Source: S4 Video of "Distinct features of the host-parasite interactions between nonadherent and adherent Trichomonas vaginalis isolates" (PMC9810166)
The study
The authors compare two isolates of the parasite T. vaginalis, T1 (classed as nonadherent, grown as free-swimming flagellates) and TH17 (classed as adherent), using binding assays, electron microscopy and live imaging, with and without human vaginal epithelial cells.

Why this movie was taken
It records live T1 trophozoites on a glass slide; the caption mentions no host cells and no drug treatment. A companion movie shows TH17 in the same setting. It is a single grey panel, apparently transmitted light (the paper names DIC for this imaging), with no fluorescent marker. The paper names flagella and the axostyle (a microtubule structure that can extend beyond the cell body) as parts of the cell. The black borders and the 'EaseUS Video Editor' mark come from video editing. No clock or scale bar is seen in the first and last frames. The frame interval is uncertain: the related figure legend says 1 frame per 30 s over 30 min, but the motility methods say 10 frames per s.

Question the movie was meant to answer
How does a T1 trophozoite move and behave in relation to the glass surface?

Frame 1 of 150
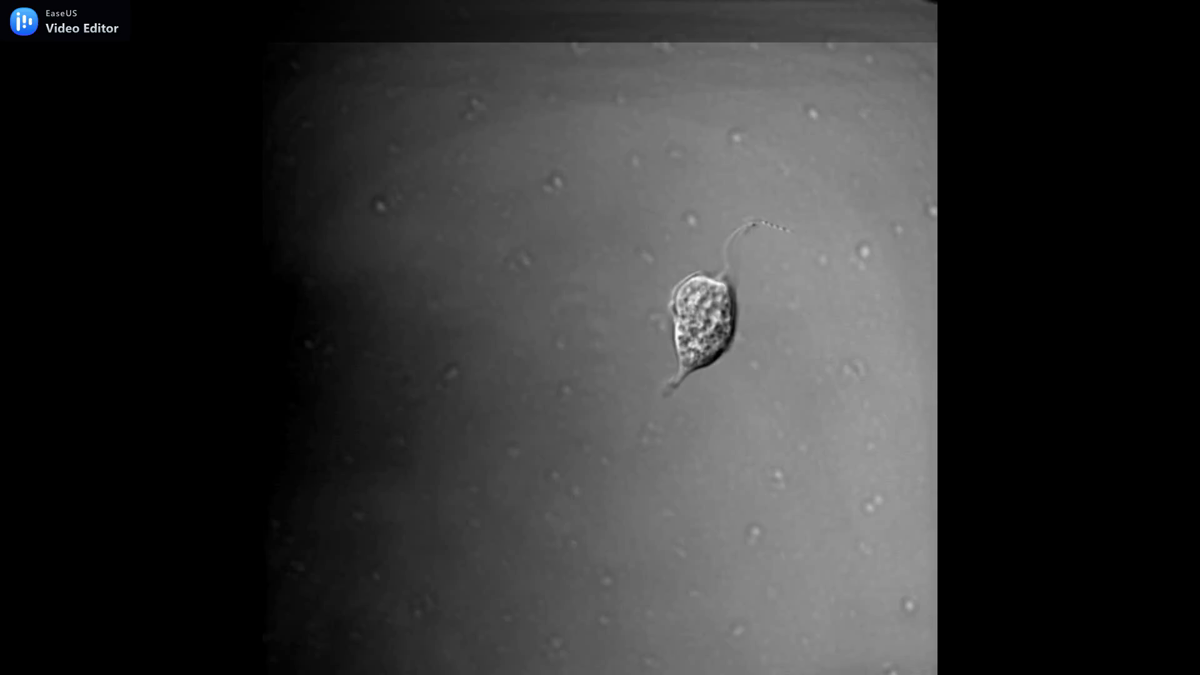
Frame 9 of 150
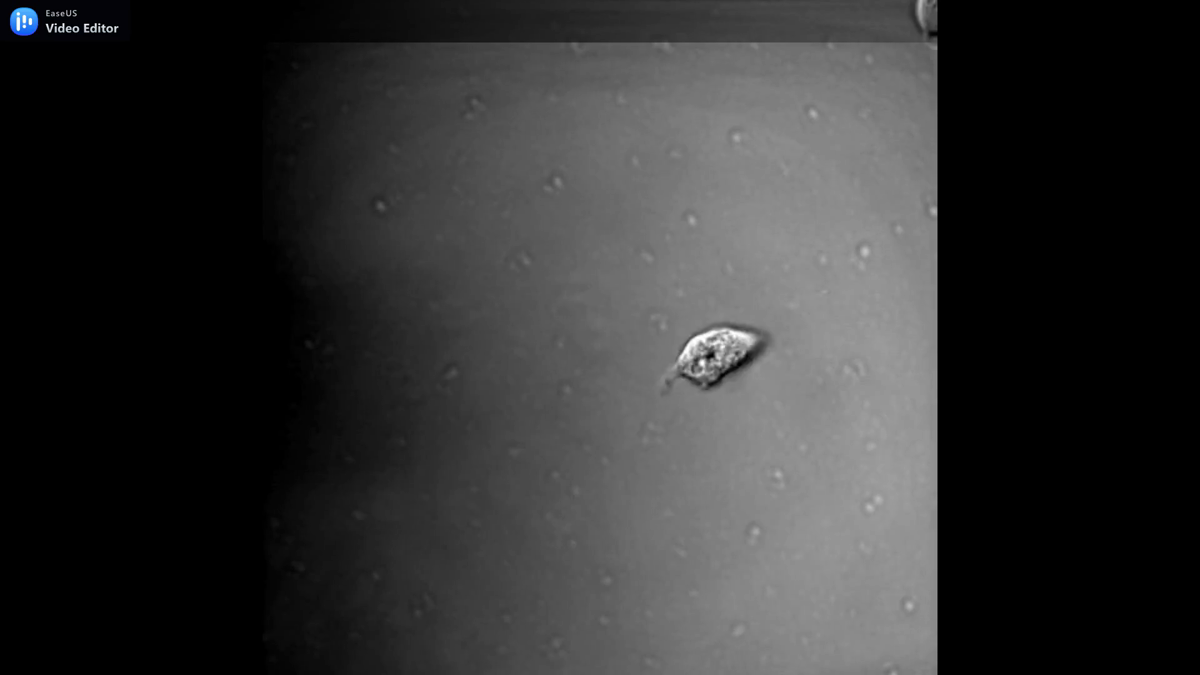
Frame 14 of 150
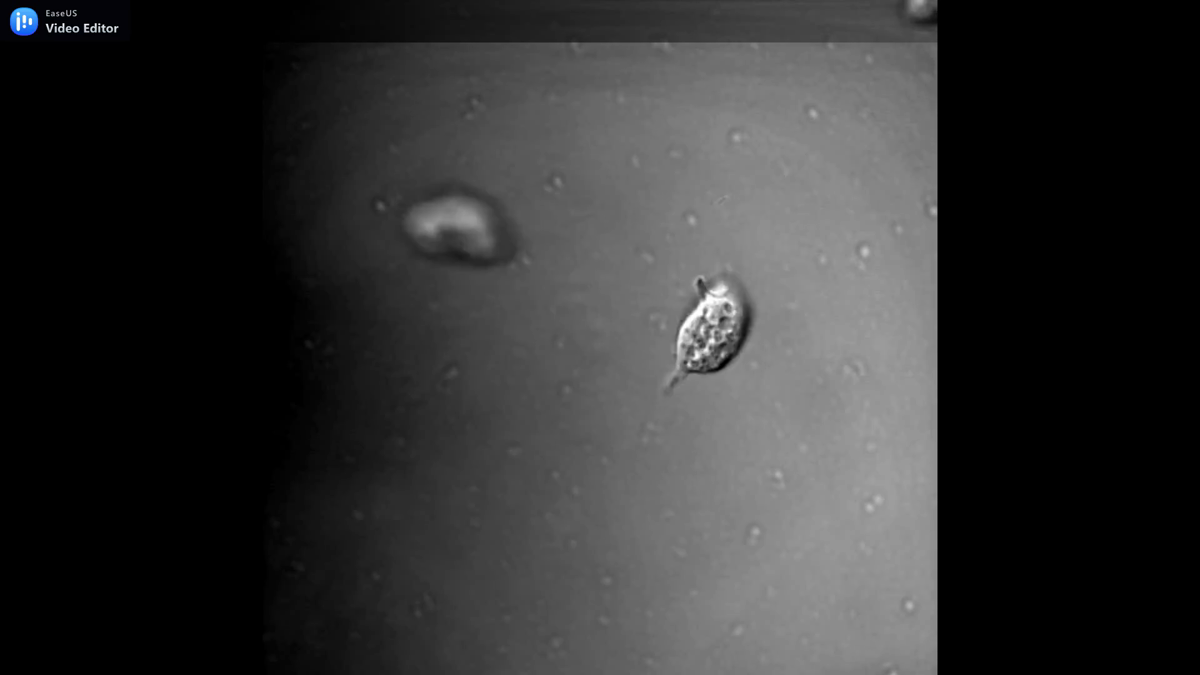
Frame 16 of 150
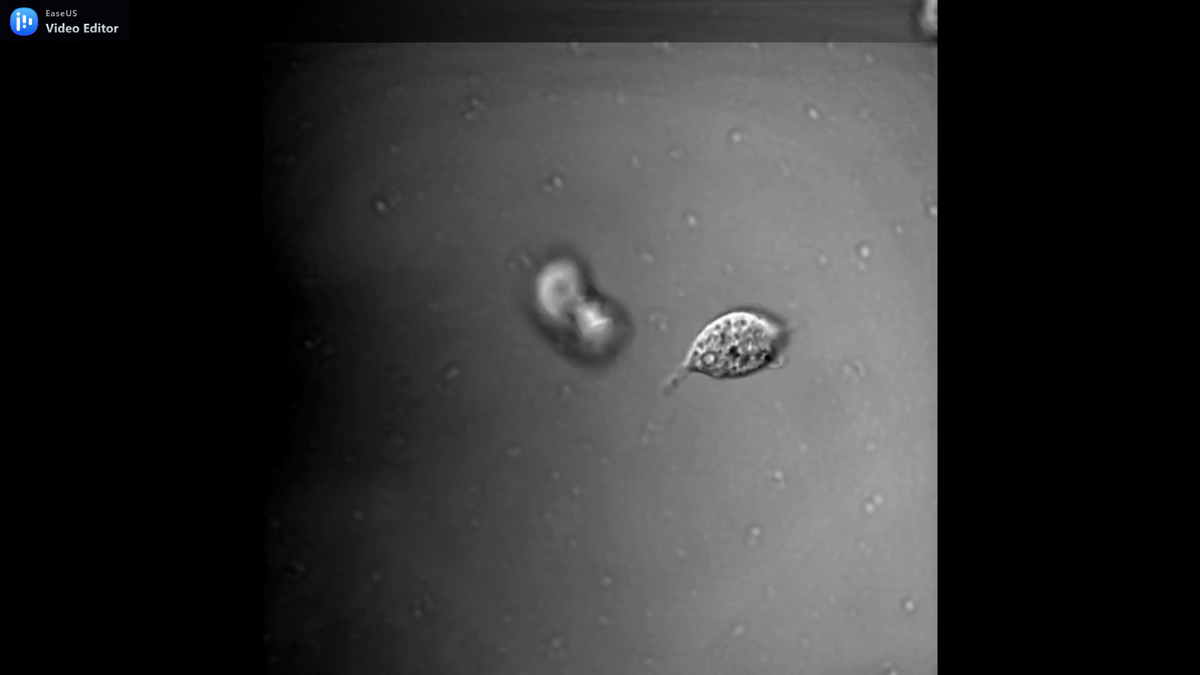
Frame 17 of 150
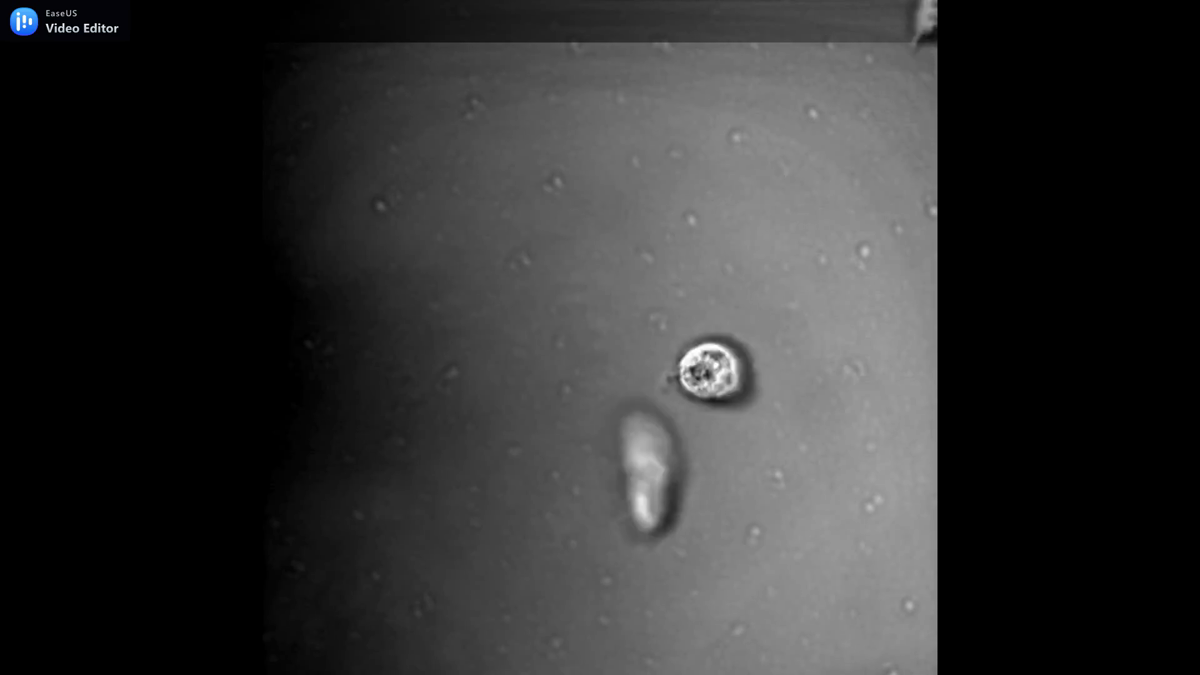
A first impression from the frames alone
A 'nonadherent' T1 cell repeatedly holds bare glass by a point at its rear tip, lets go and sticks again elsewhere. Seen: the stalk tip keeps one place among the static particles while the body swings, rolls and tips (frames 1-35). The stalk then lies on the opposite side of the body (39-43), and the tip holds a second place through about frame 86. It later slips to further positions that again act as pivots, and it reappears almost where it was after the body rears up (134-137). Known: the axostyle can project from the rear, and adherent isolates usually spread as flat amoeboid cells. Inference: the rear tip is a small, reusable adhesive site that works without host cells or spreading, so bulk binding assays may score as nonadherent cells that do make point contacts. The cause could be membrane adhesin, secreted material or nonspecific stickiness to glass.

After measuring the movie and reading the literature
Nonadherent parasite briefly pivots on its tail tip
In one Trichomonas cell from a strain called nonadherent, the tip of the tail stalk stayed at one spot on bare glass while the body swung, let go, and settled at a second spot before the cell crept off and left; the paper already describes this tail-tip contact, but only as 'occasional'.

The limits come first. This is one cell, with two hold sites and one release. Contact with the glass cannot be seen by DIC, and no chemistry, dead-cell or coated-glass control exists.

Trichomonas vaginalis T1 is called nonadherent, yet the only in-focus T1 cell here spends most of the movie held near its tail. The file repeats images (89 distinct of 150), so I used distinct images only. In frames 1-34 the tip of the rear stalk keeps one place while the body centre ranges over 40 by 57 px and swings 45 degrees; median scatter is 1.8 px for the tip, 13.8 for the body and 23 for the extrapolated front end. Those tips were hand-guided. Unguided template matching agreed with two of three templates (17 of 20 images within 8 px) and failed with the third. In frames 36-39 the tip sweeps 65-81 px per image to the other side of the body. It is then seen at a second place, 123 px away, through about frame 86. There the guided scatter (2.0 px against 5.3 for the body) is partly imposed by my marking, and unguided matching gave 3.6-5.0 px, so the second hold is visible but weakly measured. Neither place shows a resolvable particle after the cell has left.

The later claims fail. After frame 87 the tip creeps in steps of about 5-22 px and is not clearly stiller than the body. Frames 132-137 fit a continuous tether hidden in one image. The cell leaves the focal plane by 139.

The simplest cause is transient sticking of the axostyle tip, or a membrane strand at its end; an invisible film remains possible. If S4 ran at about 2 s per image like S5 and S6, the holds last some 40-50 s, which is inference.

It is not independently repeated: the other T1 movies opened do not resolve the stalk, and the TH17 stalk followed in S5 creeps. In S6 one TH17 stalk is anchored to a host cell.

The paper already cites this video for 'occasional contact to the slide surface by axostyle' and prints what appears to be this cell in Fig 5A. Its Figs 6, 7 and 10 add no T1 hold data. SEM work in PMC12500116 describes axostylar strands apparently involved in adhesion and spontaneous adherence to glass. What is left is a small timing detail from one cell, in mild tension with 'infrequently exploring'. That binding assays misclassify such cells is untested.

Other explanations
(1) Tip caught on an invisible fibre or film: no resolvable particle at 2 of 2 sites, but sub-resolution material is not excluded; about 15-20%. (2) Membrane or secreted strand as the tether: the tip ends in a faint frayed segment that lengthens after frame ~76, compatible with axostylar cytoneme-like strands; about 30% as the material basis, overlapping the main reading. (3) Cell squeezed under a coverslip: against it, the body goes out of focus in frames 17, 124 and 134 and the cell leaves; about 5%. (4) Chance stillness of a slow cell: against it at site 1 (tip scatter 1.8-2.6 vs body 13.8); weaker at site 2, where body scatter is only 5.3 and unguided tip scatter 3.6-5.0; about 2% at site 1, about 10% at site 2. (5) Drift or duplicated frames: drift under 1 px, duplicates removed; under 1%. (6) Specific adhesin versus nonspecific stickiness: cannot be told.

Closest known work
Nearest: PMC9810166 (source, opened passages): same movie, same structure, same axostyle contact with glass by T1; what is left is only the fixed-tip timing and one release-and-rehold in one cell. PMC12500116 (opened): SEM of posterior and axostylar cytoneme-like strands that seem involved in host-cell adhesion, uropods hypothesised as anchors, spontaneous adherence of T. vaginalis to glass and plastic; fixed cells only. PMC10747464 (opened): adhesion to inert flask bottom without host cells, by projections and flattening. PMC10434240 (opened): same group, T1 stays flagellate and only randomly touches host cells. PMC10270686 (opened): poorly adherent strains have few cytonemes; about cell-to-cell links. PMC10032539 (opened): T. cruzi held to a surface by membrane tethers with anchoring pads; similar mechanics, another parasite, flagellar origin.

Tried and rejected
First crop missed the cell (the supplied montage is cropped horizontally), so coordinates were redone from the full frame. An S5 script ran out of memory and was rerun. T1 pivoting in S1 and S7 could not be tested. Late pivots after frame 87 were tested and not upheld. Unguided template tracking: one of three site-1 templates failed and site-2 support was weak; the release control with these templates did not follow the tip after rotation, except at frame 34 (site 1) and frames 39-41 (site 2). Literature searches on trichomonad attachment to glass by the axostyle found only the source and SEM work.

